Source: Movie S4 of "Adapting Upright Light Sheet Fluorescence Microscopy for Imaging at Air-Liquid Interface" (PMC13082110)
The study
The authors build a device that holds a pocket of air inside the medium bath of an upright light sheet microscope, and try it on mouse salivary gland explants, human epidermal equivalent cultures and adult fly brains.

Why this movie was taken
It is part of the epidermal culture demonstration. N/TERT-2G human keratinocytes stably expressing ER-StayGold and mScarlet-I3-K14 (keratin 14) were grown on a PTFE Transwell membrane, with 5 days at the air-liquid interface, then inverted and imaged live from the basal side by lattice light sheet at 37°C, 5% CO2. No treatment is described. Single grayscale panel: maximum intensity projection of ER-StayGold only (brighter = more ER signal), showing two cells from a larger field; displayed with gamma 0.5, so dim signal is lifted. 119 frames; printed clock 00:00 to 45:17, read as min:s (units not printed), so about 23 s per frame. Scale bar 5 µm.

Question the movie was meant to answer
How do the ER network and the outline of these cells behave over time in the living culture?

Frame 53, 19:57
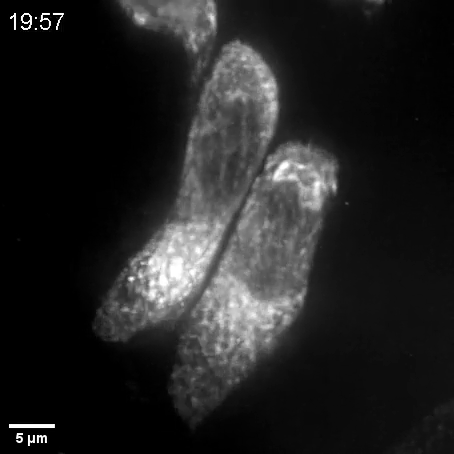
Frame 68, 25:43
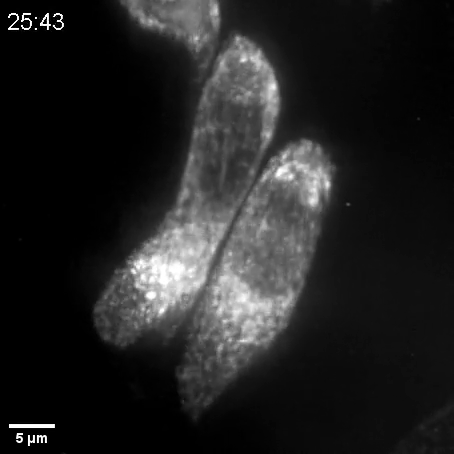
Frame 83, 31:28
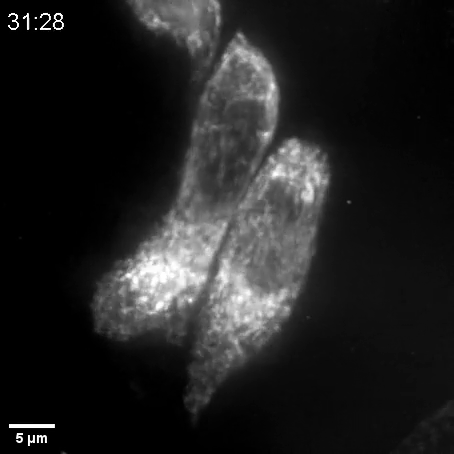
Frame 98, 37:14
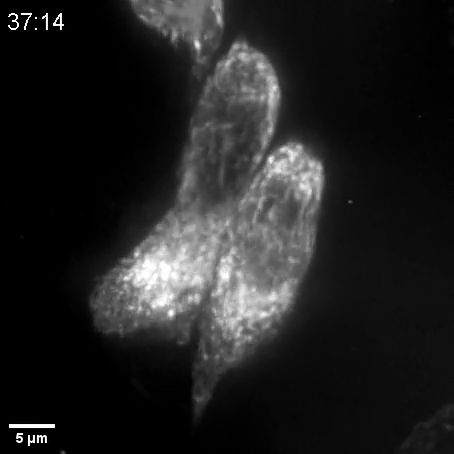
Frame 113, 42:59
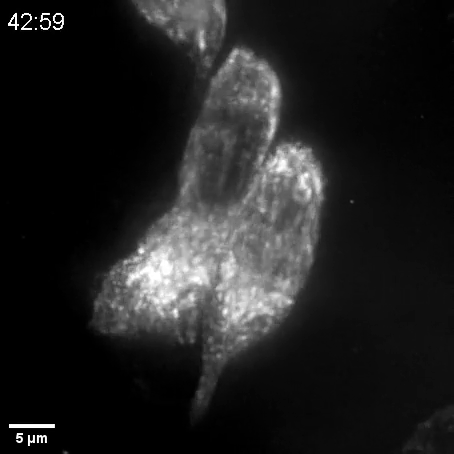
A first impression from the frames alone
Long-lived lengthwise streaks with a crossbar over the left nucleus outlast all surrounding ER detail. Seen: a straight lengthwise streak sharpens around frame 48, with a shorter transverse bar and, in frames such as 61-75, fainter parallel lines beside it. It holds its place relative to the nucleus to the end, while nearby ER changes within minutes. Established: the nuclear envelope is continuous with ER and can form stable invaginations. Inference: a fold formed or came into view during the recording, perhaps as the cell end contracted at that time. The parallel lines suggest a set of grooves along the cell axis, perhaps pressed in by keratin or actin bundles. ER lying on stable microtubules remains possible.

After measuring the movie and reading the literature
A lasting membrane streak across one cell's nucleus
In one living human skin cell (1 of the 2 cells filmed), a straight bright line of ER-labelled membrane over the nucleus keeps its place for about 27 minutes while most nearby ER detail rearranges; what the line is, and whether it formed during the movie, could not be tested.

What decides the identity of this line could not be tested: the movie is a single-channel projection, without depth, lamin or cytoskeleton. All claims below concern one streak in 1 of 2 filmed cells.

SEEN. A line of ER-StayGold signal, about 0.6-0.7 um wide and 3-6 um long, lies over the left nucleus nearly along the cell's axis. From about frame 45 to 119 it forms one unbroken track. It is not a repeated frame or a fixed stripe in the background, and it also appears in Movie S3, a rendering of the same acquisition, which is not an independent repeat. Late in the movie it shifts about as the upper right rim does, though more than the lower left rim.

Over 15 minutes the streak patch keeps a correlation of 0.80, above all 50 interior patches elsewhere (median 0.34) and all 12 in the right nucleus (0.23-0.52). Three results narrow 'outlasts all surrounding ER'. Two patches at the right cell's margin nearly equal it (0.79, 0.76). Other patches over the left nucleus reach 0.70, so that region is quiet as a whole. And a second, stronger lengthwise ridge at x 237-239 in frames 26-40 faded, so parallel lines there are not all lasting.

ONSET. The line barely brightened between frames 37 and 61 (90 to 99) while its flanks darkened (73/55 to 54/46). The left nuclear region lost 44% of its signal while perinuclear ER and the right nucleus gained. When I added the late streak to early frames, my detector recovered it in only 10 of 54 trials. Early absence therefore cannot be claimed; unmasking is at least as good an account as formation. The crossbar was visible long before frame 48. I found no support for a contraction trigger, with a weak measure.

INFERRED. A fold of the nuclear envelope is the likeliest reading (0.5), ER held on a stable cytoskeletal bundle the main rival (0.35). The transient parallel line favours the rival somewhat. Keratin as cause is untested.

The source text, Fig. 3, Table S1 and Fig. S2 do not mention it, nor do the passages read in the published version. The nearest paper I opened, PMC13650492, already reports wrinkles that last longer in crowded epithelial nuclei. What is left is a candidate example in one keratinocyte. The original z-stack could show whether the line sits inside the nuclear outline.

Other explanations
1. ER tubule or narrow sheet on a stable cytoskeletal bundle above or below the nucleus: 0.35. For: texture in both nuclei runs along the cell axis (14-17 deg); a transient parallel line existed. Against: right-nucleus streaks decorrelate (0.01 after 11 windows). Needs depth and drug tests, not available.
2. Tubular invagination inside the nucleus, seen side-on: 0.1. For: reported as stable in interphase. Against: in culture these tubes are mainly vertical.
3. Deskew, deconvolution or fixed-pattern artefact: 0.05. Against: no background line, tilts and shifts late in the movie. Partial weakness: its shift matches one rim better than the other.
4. Keratin pressing in a groove: a cause that could apply to the fold, untested. No distinct K14 line at the streak, but the rendered colours cannot exclude one.

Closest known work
Nearest, opened: PMC13650492. Live MCF10A cells with Halo-lamin B1: nuclear wrinkles are transient at low density and longer-lasting in crowded cells (tracked n = 28 and 21 cells), explained by passive folding of excess envelope. Same: lasting lines over confined human epithelial nuclei in projection. Differs: lamin marker, breast cells, 2D culture, quantified. Left as new: only a candidate example, by ER marker, in one keratinocyte at an air-liquid interface.
Opened: PMC9243388, review of nuclear folds and nucleoplasmic reticulum; cites Broers 1999 (invaginations highly stable in interphase) and Fricker 1997 (long dynamic tubes), which I did not open.
Abstracts only: PMC5547041 (nucleoplasmic reticulum formation), PMC4678118 (actin contractility deforming nuclei and lamina), PMC5730574 (actin cap).

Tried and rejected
Rejected: repeated frames; fixed background stripe; bleaching as the cause of the darkening, since perinuclear ER and the right nuclear region brighten.
Inconclusive: early absence of the streak (injection recovered 10 of 54); contraction trigger (threshold shadow area 4100-4990 px, limited by the box); K14 overlap in Movie S3; co-motion with the left rim (0.41; partial late shift).
Came out against the first reading: onset at 48 as formation; crossbar as part of the same onset; all parallel lines lasting (a stronger one fades by about frame 45); uniqueness (two margin patches nearly equal; left nuclear region generally stable). Whole-cell phase correlation was too crude to use beyond showing little drift.

